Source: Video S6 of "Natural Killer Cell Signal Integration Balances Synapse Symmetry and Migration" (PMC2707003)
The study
The authors ask how NK cells combine signals from different surface receptors when they touch a target. They replace the target cell with glass coated with antibodies that bind chosen receptors, and film the cells on it. The receptors include the integrin LFA-1, the activating receptor NKG2D and the inhibitory receptor NKG2A.

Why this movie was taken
It belongs to a set filmed on different coatings. Here a cell of the human NK line NKL, expressing YFP-actin, is on glass coated with an equal mixture of anti-LFA-1 and anti-NKG2A antibodies. There is one greyscale panel; brightness reports YFP-actin close to the glass, because TIRF microscopy lights only a thin layer at the surface. The printed clock runs from 0 to 81 s, about 1 s per frame; how long after first contact it starts is not stated. Playback is 15× real speed. Scale bar 5 µm.

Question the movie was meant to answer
When LFA-1 and NKG2A are bound together, what shape does the cell's contact with the glass take, and how is actin arranged in it over time?

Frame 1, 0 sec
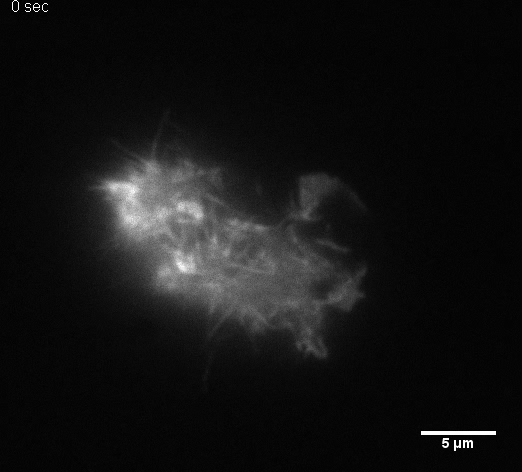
This NK cell is gripping the glass through a lopsided, elongated contact, which suggests that it is polarised rather than spreading evenly. NK cells decide whether to kill by weighing receptor signals at the contact. LFA-1 provides adhesion and, in lymphocytes generally, drives actin assembly that supports spreading or crawling. Activating receptors such as NKG2D signal through kinases and Vav1 to build a broad synapse, often with a peripheral actin ring. NKG2A, paired with CD94, carries ITIMs that recruit phosphatases such as SHP-1 and can cut that signalling short. The coating here engages LFA-1 and NKG2A without a deliberate activating ligand, so the test is whether the cell forms a stable, symmetrical contact or something else.

YFP-actin reports a footprint about 20 µm long with no continuous ring. Actin is densest at one end, in patches and a curved, partly ring-like structure, while a fainter meshwork with fine bundles fills the middle. The opposite end extends thin, separate sheets that resemble lamellipodia, and slender fibres project from the margins, either filopodia or retraction fibres. The sheet-bearing end is probably the front and the dense end the rear, but one frame cannot show direction. Some of the brightness could also reflect closer or thicker membrane there.

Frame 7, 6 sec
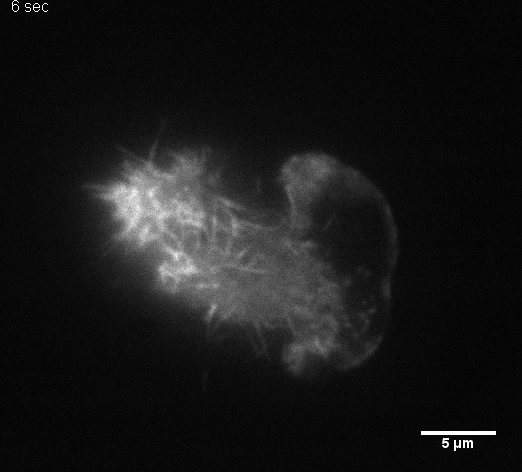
The NK cell is pushing out a single broad front, which supports the earlier guess that the sheet-bearing end leads. Over 6 s the separate sheets give way to one smooth, curved margin outlined by a thin YFP-actin rim. The rim first extends from the upper lobe, then closes around the lower side after about 4 s, as the small sheet there breaks into spots. The edge gains roughly 2 µm, fast enough to suggest rapid Arp2/3-driven polymerisation downstream of LFA-1, though pressure-driven swelling could contribute.

Behind the rim lies a dark zone, where the membrane may arch above the TIRF layer or simply hold little actin, so the front probably touches the glass mainly at its margin. The rear tip hardly moves, so the cell is extending its front rather than translocating. Its bright patches loosen into a fibrous mesh, indicating actin turnover there. This rim is one-sided, unlike a symmetrical synapse's ring.

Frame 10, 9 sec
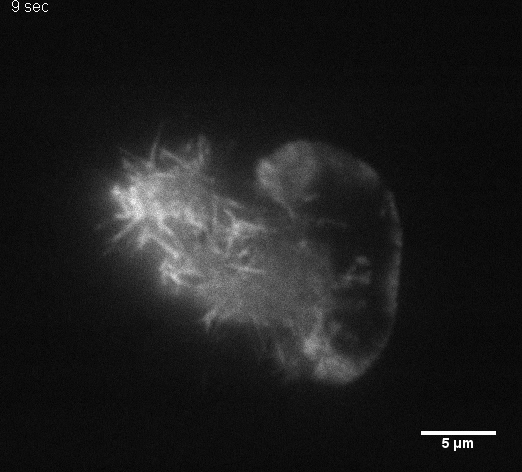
The NK cell is now widening its front more than advancing it. The upper lobe spreads sideways and back along the cell's flank by nearly 2 µm in 3 s, whereas the leading margin gains only a few tenths of a micrometre. On the lower side, the older small sheet fades as a new lobe fills in beside it, so the front becomes a broad fan, probably because actin assembly has shifted from the tip to its two corners.

The YFP-actin rim thickens along the lower half of the leading margin, while the dark zone behind it expands into what was meshwork. Either actin there disassembles or the membrane lifts from the glass; the few remaining spots may be isolated contacts.

Several mid-body bundles stay in place, suggesting that they are anchored, possibly through LFA-1. At the rear, the outermost spike disappears and the dense patch resolves into separate fibres, a possible first hint of retraction, though bleaching may add to the dimming.

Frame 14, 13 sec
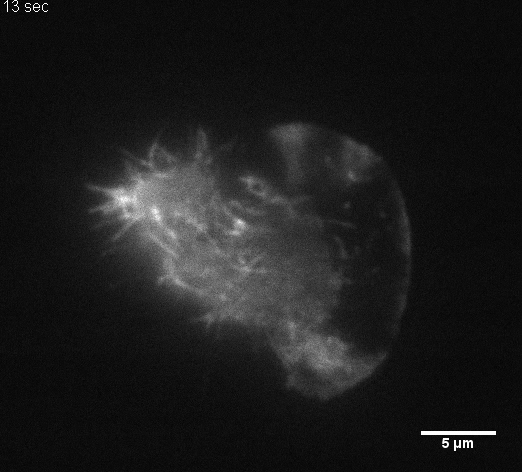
The NK cell keeps fanning out its front rather than crawling forward: over 4 s both corners push outward by about 1.2 µm, roughly twice the gain at the leading margin. Actin is being redistributed behind that edge. The upper lobe's YFP-actin sheet hollows out from 10 s, leaving a wedge at the margin and a small loop near the body, so the dark zone now spreads into it. The lower lobe instead fills with dense actin, and the rim between them thins. This probably reflects local cycles of assembly and disassembly, though membrane lifting could also darken the upper lobe.

The rear tapers to a bright focus with spikes reaching more than 1 µm beyond its earlier margin. That weakens my hint of retraction; the spikes may be growing filopodia, or fibres newly lying against the glass. Mid-body bundles stay put, but one cluster compacts into a spot, perhaps through myosin contraction or local polymerisation. The contact remains asymmetric.

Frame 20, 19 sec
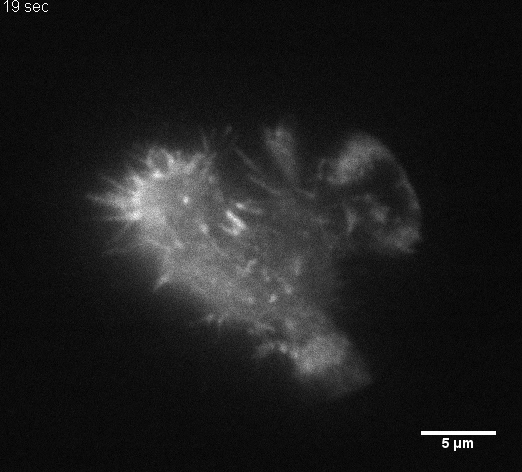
The NK cell has lost its continuous front and now holds the glass with separate lobes, so the single broad front was transient. The YFP-actin rim fades in place along its lower half at about 15-16 s, without sweeping inward. This suggests local actin disassembly or membrane lifting out of the TIRF layer more than a steady pull-back, though the lower lobe does narrow and dim afterwards.

The surviving upper sector still advances by about 0.6 µm. New actin patches appear in the dark zone behind it and at its broken end, probably as assembly or membrane contact resumes there. The wedge on the flank becomes isolated as the margin beside it disappears.

Small actin foci arise in the lower mid-body from 16 s, perhaps new adhesion-linked assembly. The spot I thought was compacting opens into short parallel bars, which weakens the contraction idea. The rear's bright focus spreads into a spiky fringe but its tip stays put, so the cell is remodelling its contact rather than translocating.

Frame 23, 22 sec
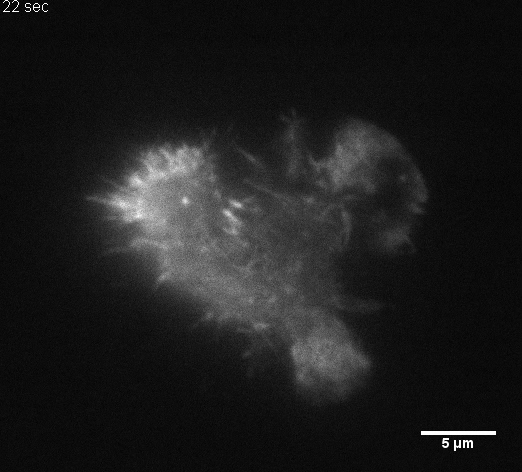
The NK cell is rebuilding its two front lobes separately rather than restoring one continuous margin. In the upper lobe, YFP-actin fills the flank-facing side as that edge pushes outward by about 1 µm, roughly twice the gain at its leading side. The newer patches near its broken end fade, so protrusion is again shifting sideways. The lower lobe, which had been dimming, refills toward its tip and becomes a blunt, more even sheet, while small spots along its inner flank disappear. Arp2/3-driven assembly probably restarts in each lobe, although renewed membrane contact would look similar.

At 21 s a faint, narrow process appears between the lobes, perhaps a new protrusion or a fold settling onto the glass. The isolated flank wedge thins to spiky remnants. Most lower mid-body foci fade within about 6 s of appearing, which argues against lasting adhesions, whereas the short bars and one rearward spot persist. The rear tip stays anchored, so the contact remains asymmetric and is still being remodelled in place.

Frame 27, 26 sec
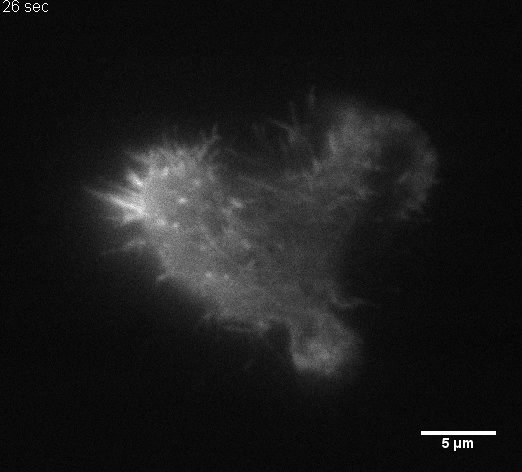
The NK cell is now favouring one front lobe over the other: the upper lobe keeps protruding while the lower one retracts, so its refilling was brief. The forward-facing side of the lower lobe draws back by about 1.2 µm in 4 s, while its underside hardly moves; its even sheet rounds up and YFP-actin clears from its base, leaving a brighter band toward the tip. Actomyosin contraction or lost adhesion probably pulls it in, although peeling off the glass could contribute.

The upper lobe gains about 1 µm on its flank-facing side and roughly half that at its leading side. Its dense flank-side actin loosens into a fibrous mesh with fine spikes, while the patch at its broken end disappears. Protrusion therefore keeps turning sideways.

The process between the lobes shrinks to a thin, kinked fibre, which argues against a growing protrusion. Most of the short mid-body bars dissolve, making them less likely to be lasting anchors, while new foci appear rearward from 25 s. The rear's thick fringe resolves into radial spikes, but its tip still holds.

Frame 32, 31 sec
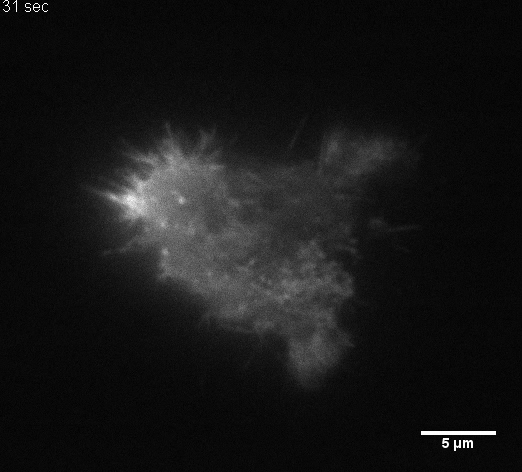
The NK cell has reversed its preference: the upper lobe it was favouring collapses while new actin assembly begins between the lobes. The upper lobe's leading YFP-actin rim fades largely in place by 28 s, then its outer flank-facing edge draws back about 2 µm, leaving a wedge. Loss of the rim's actin or its contact probably comes first, with contraction pulling in what remains. Straight fibres persist outside the shrunken lobe, as expected of retraction fibres.

The body meanwhile fills the hollow of its upper flank: by about 30 s the denser footprint between rear and lobe reaches roughly 1-1.5 µm farther out and ends in a nearly straight margin. Membrane there is probably settling onto the glass, because a faint signal already covered much of that ground.

From about 28-29 s, small foci appear in the lower front of the body and multiply within 2 s into a net-like patch several micrometres wide, as the adjoining margin bulges outward by about 1 µm. Such rapid spread suggests a burst of Arp2/3-driven assembly, although membrane settling could contribute. The lower lobe narrows, then its tip re-extends by about 0.5 µm. One bright rearward spot and the spiky rear tip hold, so the cell is switching protrusion sites without translocating.

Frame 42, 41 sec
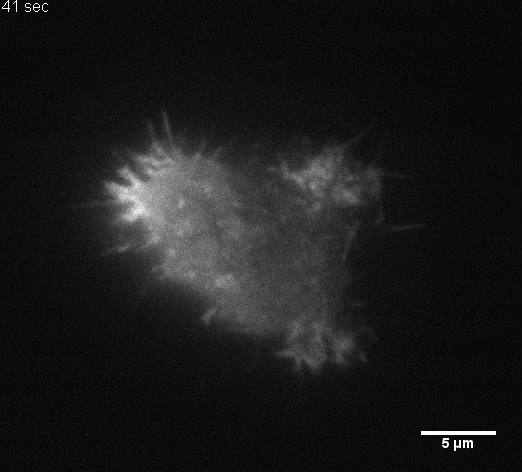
The NK cell has shut down its new mid-front actin burst and returned assembly to the two front corners. The net-like YFP-actin patch peaks around 33-34 s, reaching into the base of the lower lobe, then fades in place and is nearly gone by 39 s. A life of about 10 s, with little advance of the margin, suggests self-limiting Arp2/3-driven assembly rather than a lasting protrusion; excitable actin waves behave similarly in other cells, though membrane lifting could also dim it.

The upper lobe finishes collapsing to thin fibres by 36 s. Foci then line up nearer the body at 38-39 s and merge into a dense mesh by 41 s, so this corner can restart within seconds. The lower lobe's smooth sheet draws back about 1 µm and becomes a branched tuft, probably by bundling of its remaining actin plus fresh assembly.

At the rear, several foci brighten and fade, while the fringe thickens into stubby fingers and some spikes lengthen. That end still holds, so the cell keeps remodelling without translocating.

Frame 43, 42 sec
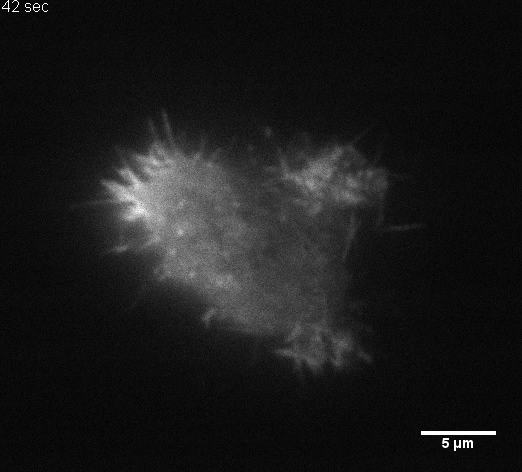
The NK cell is turning the restarted actin mesh at its upper front corner into a protrusion. In about 1 s, the mesh's outer end moves forward by roughly 0.5 µm and fills with YFP-actin, while a faint arc now bridges the gap between its two dense parts, like the start of a new margin. Actin therefore reappeared nearer the body first and is now spreading outward, as expected if Arp2/3-driven assembly is pushing the membrane, although membrane resettling onto the glass could look similar over so short a time. The new sheet is growing among fibres left by the earlier collapse, so it probably reuses ground the cell still holds.

The lower lobe keeps its branched form, with only slight lengthening of a few outer fingers. The mid-front stays dim, showing no second burst yet, and the spiky rear holds its position. The contact remains polarised, with no continuous actin ring.

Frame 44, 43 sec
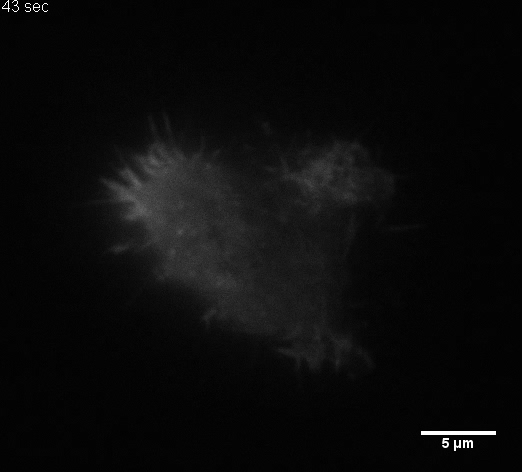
The NK cell keeps extending its restarted upper front corner, which supports the idea that the new mesh is becoming a protrusion. YFP-actin dims across the whole footprint to about 40% within 1 s while the pattern stays the same. The background and its noise outside the cell fall by nearly the same factor, so this is most likely a change in how this one image was scaled, not actin loss or detachment.

Despite the dimming, the mesh's outer edge moves forward by about another 0.5 µm and rounds into a smoother margin, as its top closes into a fine net. Branched assembly at the membrane probably continues there, although membrane settling onto the glass would look similar. The lower lobe may be following: a faint curved edge now lies just beyond its outermost fingers, perhaps a thin sheet starting to fill between them, but the signal is too weak to be sure.

The rear fingers and mid-body spots keep their positions, so the cell is still anchored and remodelling only its front corners.

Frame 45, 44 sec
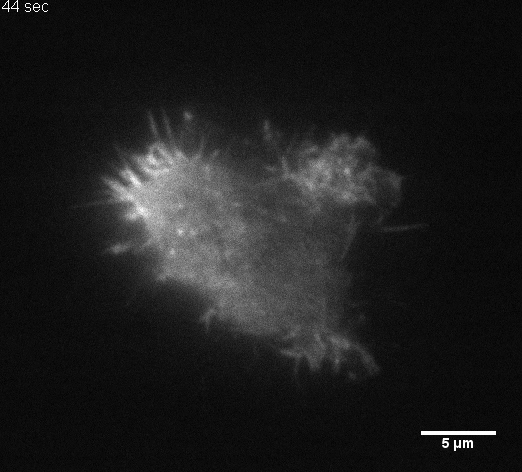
The NK cell is now protruding from both front corners at once, each led by a thin actin-rich margin. YFP-actin brightness returns across the whole footprint with the same pattern, confirming that the previous second's dimming was not actin loss.

The upper corner's dense mesh extends another 0.3-0.4 µm or so, and its leading side ends in a curved rim with a dimmer zone behind, a small version of the early broad front. The lower lobe's suspected edge is now clear: a narrow actin arc has moved slightly beyond the older fingers, with dim space between. Arp2/3-driven assembly at the membrane probably builds both rims, although the edges could also be settling onto the glass.

Between the corners, the front margin shows no comparable rim, and the rear fingers and mid-body spots keep their positions. A bright focus has, however, appeared just outside the upper flank beside the rear, absent 1 s earlier, with fainter signal beneath it. It may be the first contact of another protrusion. There is still no continuous ring or translocation.

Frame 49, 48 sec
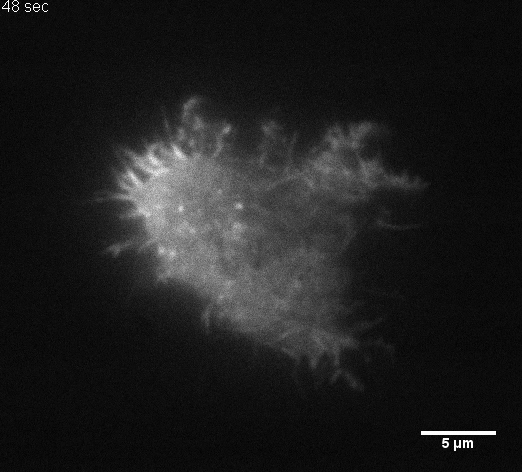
The NK cell has begun protruding from its upper flank beside the rear, so protrusion is no longer limited to the front. The lone YFP-actin focus there gains neighbours at 45 s, and by 47-48 s they link into small loops and strands reaching over 3 µm beyond the body. Scattered actin assembly is probably building a ruffle, although raised membrane settling onto the glass would also produce disconnected patches first.

At the rear, the dense fringe draws in by about 0.7-0.9 µm, probably through contraction or shortening of its fingers. A separate lower spike holds, so this is only local retraction.

Both front rims prove short-lived. The upper lobe's mesh thins and splits into two arms, one a narrow point extending more than 1 µm; the lower lobe's arc breaks into splayed fibres. Meanwhile, a mid-body focus brightens and stays put, perhaps a new adhesion-linked site. The contact remains asymmetric, without a ring.

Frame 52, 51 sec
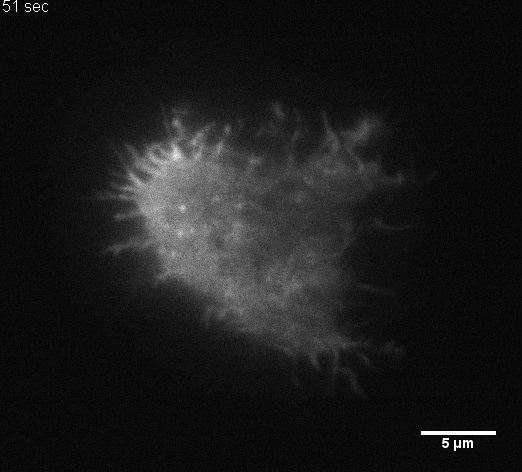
The NK cell is losing the sheet-like parts of its margin while keeping slender spikes on the glass, but the upper-flank ruffle leaves a gain behind. The ruffle's outermost YFP-actin loop disappears by 49 s and the remaining strands sort into radial spikes, yet the dense body margin beneath them now lies roughly 1 µm farther out than before the ruffle formed. Part of the protrusion was therefore probably consolidated, either by assembly at the spike bases or by the body settling behind it.

The rear moves the other way: actin clears between its fingers and the margin there has drawn in by more than 1 µm since 44 s, while most finger tips hold. Branched actin is probably disassembling or being pulled back between bundled filaments, leaving filopodia or retraction fibres, although membrane lifting would look similar.

Both front lobes thin: the upper mesh opens into a sharp spike and a diffuse tuft, its pointed arm breaks up, and the lower lobe's dense base gives way to separate fibres. The mid-body focus I thought might be a new adhesion site fades by 51 s, which argues against that, whereas the longer-lived rearward spot persists and another appears near it. The footprint shifts slightly toward that flank, without clear translocation.

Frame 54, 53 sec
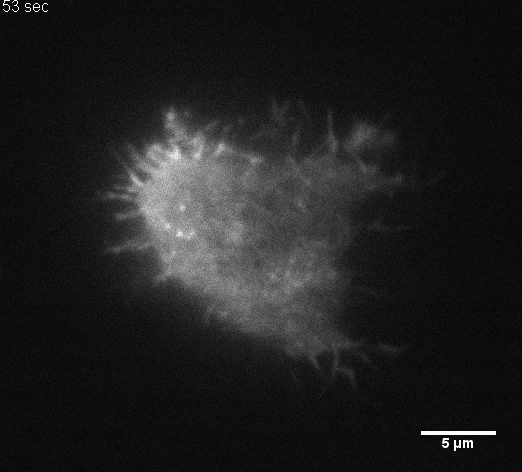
The NK cell is still retreating to slender attachments at its edge while starting a small cluster of actin foci near the rear. The newer rearward spot gains neighbours by 52 s, and by 53 s three or so YFP-actin foci form a short row just inside the margin, while two mid-body foci fade. These may be new adhesion-linked assembly sites, but earlier foci lasted only seconds. The older rearward spot holds its place.

On the upper flank, several spikes shorten toward the body and a thin actin strand now links their bases, probably as the ruffle's remains are drawn in or bundled along the margin. One projection beside the rear instead thickens, so local assembly continues.

At the front, the upper tuft spreads sideways by about 1 µm but stays diffuse, perhaps a loosely attached ruffle. The lower lobe's longest finger shortens by nearly 1 µm, while its forward tuft narrows into a fibre. The rear tip holds, so there is still no translocation or actin ring.

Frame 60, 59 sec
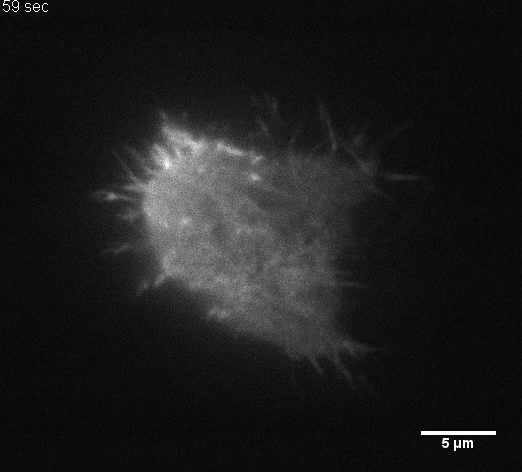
The NK cell is gathering its upper-flank ruffle into a compact band of actin while its front corners keep shrinking to spikes. The thickened projection beside the rear shortens and merges with neighbouring spike bases from about 55 s, and the strand linking them brightens along the margin. Contraction or bundling probably draws this actin inward, although new assembly could add to it. The band covers only that flank and is not a ring.

At the front, both corners briefly form small webs between their fingers around 55-56 s, then lose them. The lower lobe's longest finger ends about 2 µm shorter, while the upper corner shows a straight spike several micrometres long at 58 s. It appears within about 1 s, which suggests an existing filopodium or retraction fibre settling onto the glass more than new growth.

The rearward row of foci fades by 58 s, and the longer-lived spot also dims, so neither was a lasting anchor. A new focus forms at 56 s just inside the band and brightens. The rear spikes still hold.

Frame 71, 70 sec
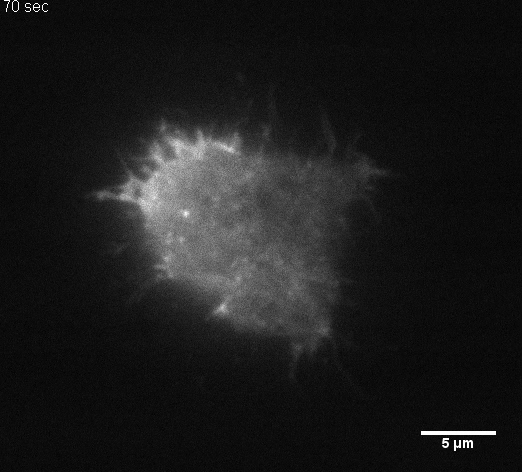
The NK cell is shrinking its contact from the front while its rear stays attached. The lower front lobe draws back about 2-3 µm, mostly between 61 and 66 s, leaving a blunt corner with thin trailing fibres. Such fibres suggest retraction, probably by actomyosin pulling as front assembly wanes. The upper corner's long spikes also shorten or disappear, despite a brief tuft there.

On the lower side, the margin caves in near a YFP-actin focus that becomes a bright point joined to the body by a straight strand. That point may be an adhesion resisting tension, or a fold in the membrane.

The upper-flank band does not stay compact: actin clears between its bundles, leaving regular spikes. The rear tip holds as a small web fills its base, but the lower rear spikes fade. The focus inside the band gives way to a short bar, mostly gone by 70 s. Most of a brief row of rear foci also fades, but one, about 0.5 µm from the old spot, brightens by 66 s and persists.

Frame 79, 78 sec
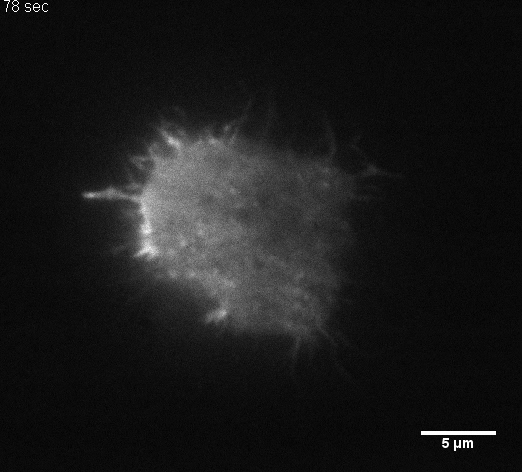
The NK cell has shifted its brightest edge actin from the base of the rear spike to a strip along the neighbouring margin, while its front corners keep thinning. The small web at the spike's base fills to a dense wedge by about 72-74 s, then dims as YFP-actin brightens along about 3.5-4 µm of the lower rear margin between 75 and 77 s. This could be assembly spreading sideways along the edge. The edge there moves outward by no more than about 0.5 µm, so a membrane fold settling onto the glass would look similar. The strip is confined to one side, so there is still no ring.

As the wedge clears, it leaves a slender process whose tip lies roughly 0.6 µm farther out. On the upper flank, the band's remnants break into separate, dimmer spikes.

The bright point on the lower side forks by 73-74 s and loses its straight strand, peaks around 75-76 s, then dims. That favours a small fold or ruffle over a tension-bearing adhesion. The rear spot I called persistent also fades by 77 s. The front's lower corner draws back slightly, exposing thin fibres, while the overall footprint stays in place.

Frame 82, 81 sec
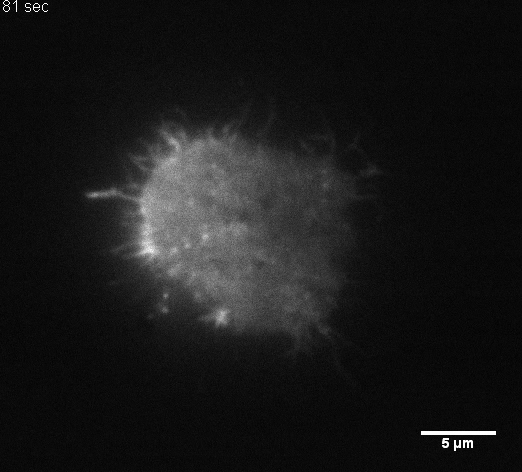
The NK cell ends the movie still starting and dropping small actin structures at its edge, now mainly on the lower side. At 79 s two YFP-actin foci joined by a faint strand appear about 2 µm outside the caved-in margin, and by 81 s there are three. The upper-flank ruffle began similarly, so this may be a new ruffle or raised membrane touching the glass. Nearby, the forked point rounds up and brightens into a small spiky patch, so its dimming was brief.

At the rear, the edge strip dims slightly except at its lower corner, where a row of three foci sharpens inward, perhaps adhesion-linked assembly. The rear spike holds, while the front's lower fibres fade.

The contact is now much rounder than at 0 s, when it was nearly twice as long as wide, but its actin is still one-sided. A broad front appeared and collapsed into short-lived local protrusions, without a ring or clear translocation. Other work found that cells of this line form an actin ring when stimulated through NKG2D but not through NKG2A (PMC3172219). Nothing in this movie alone shows what NKG2A adds to LFA-1.

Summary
NK cells weigh adhesion, activating and inhibitory signals where they touch a target. Here LFA-1 supplies adhesion and probably promotes actin assembly, while NKG2A can recruit phosphatases that limit activating signals. The cell began elongated, with dense actin at one end and separate sheets at the other (0 s). By 6 s the sheets joined into a broad, thin-rimmed front, which fanned sideways to 13 s and broke into two lobes by 19-22 s. These lobes extended and collapsed in turn, while the hollow upper flank filled to a nearly straight margin by about 30 s. A net-like actin patch between the lobes lasted about 10 s (28-39 s). The upper corner then regrew by 3-4 µm until about 51 s; the lower one restarted only briefly.

Around 44-54 s a ruffle left the upper flank roughly 1 µm farther out as the rear margin drew in by about 1.5 µm. Sheets then gave way to spikes and the front shrank. The footprint went from about 150 to 205 µm² (20 s) and back to about 170 µm². It never clearly translocated, so "front" and "rear" remain guesses.

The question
With LFA-1 and NKG2A engaged, this cell's contact changed from elongated (0 s) to fan-shaped (about 9-13 s), two-lobed (22 s), roughly triangular (53 s) and finally rounded with a spiky edge (81 s). Its length-to-width ratio fell from about 1.8 to 1.2. Actin formed short-lived one-sided rims, meshes, foci and spikes, most densely at the "rear"; no complete ring appeared, even when the outline rounded.

The companion movies give single-cell comparisons. On anti-NKG2D alone (Video S2), a complete peripheral actin ring formed by about 100 s. On anti-LFA-1 alone (Video S5), a spiky, ringless contact spread fairly evenly for about 4 min, then elongated. On anti-NKG2A alone (Video S3), the footprint stayed nearly constant, and with NKG2D added (Video S4) no ring formed. Lack of a ring and a polarised shape therefore do not require NKG2A, and nothing here shows that NKG2A stopped LFA-1-linked protrusion. Other work agrees that cells of this line form a ring through NKG2D but not NKG2A (PMC3172219). With one cell per coating, unknown contact times and only 81 s here, differences between cells cannot be assigned to a receptor.

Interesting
First, the actin patch at 28-39 s spread and vanished with only about 1 µm of edge advance. It could be an excitable Arp2/3 wave; I am moderately unsure, because membrane settling would look similar. Imaging a membrane marker alongside actin in TIRF, with and without CK-666, would separate these.

Second, this cell made broad, rapidly switching lamella-like fronts and then rounded, whereas the LFA-1-only cell went from round to elongated. The order could reflect NKG2A, time since contact or cell-to-cell variation, and I cannot choose between them. Many cells per coating, timed from first contact, with interference reflection imaging and SHP-1 inhibition, would help.

Third, many small actin foci lasted only seconds, sometimes in rows (53 and 81 s), although one rearward spot persisted or recurred for nearly 40 s. Similar foci dot the NKG2A-only footprint. In T cells, WASP builds actin foci in response to receptor signalling (PMC4355629); here they could equally be endocytic actin, probing protrusions or nascent adhesions, and my confidence is low. Two-colour TIRF with clathrin, talin, WASP or labelled NKG2A would test this.

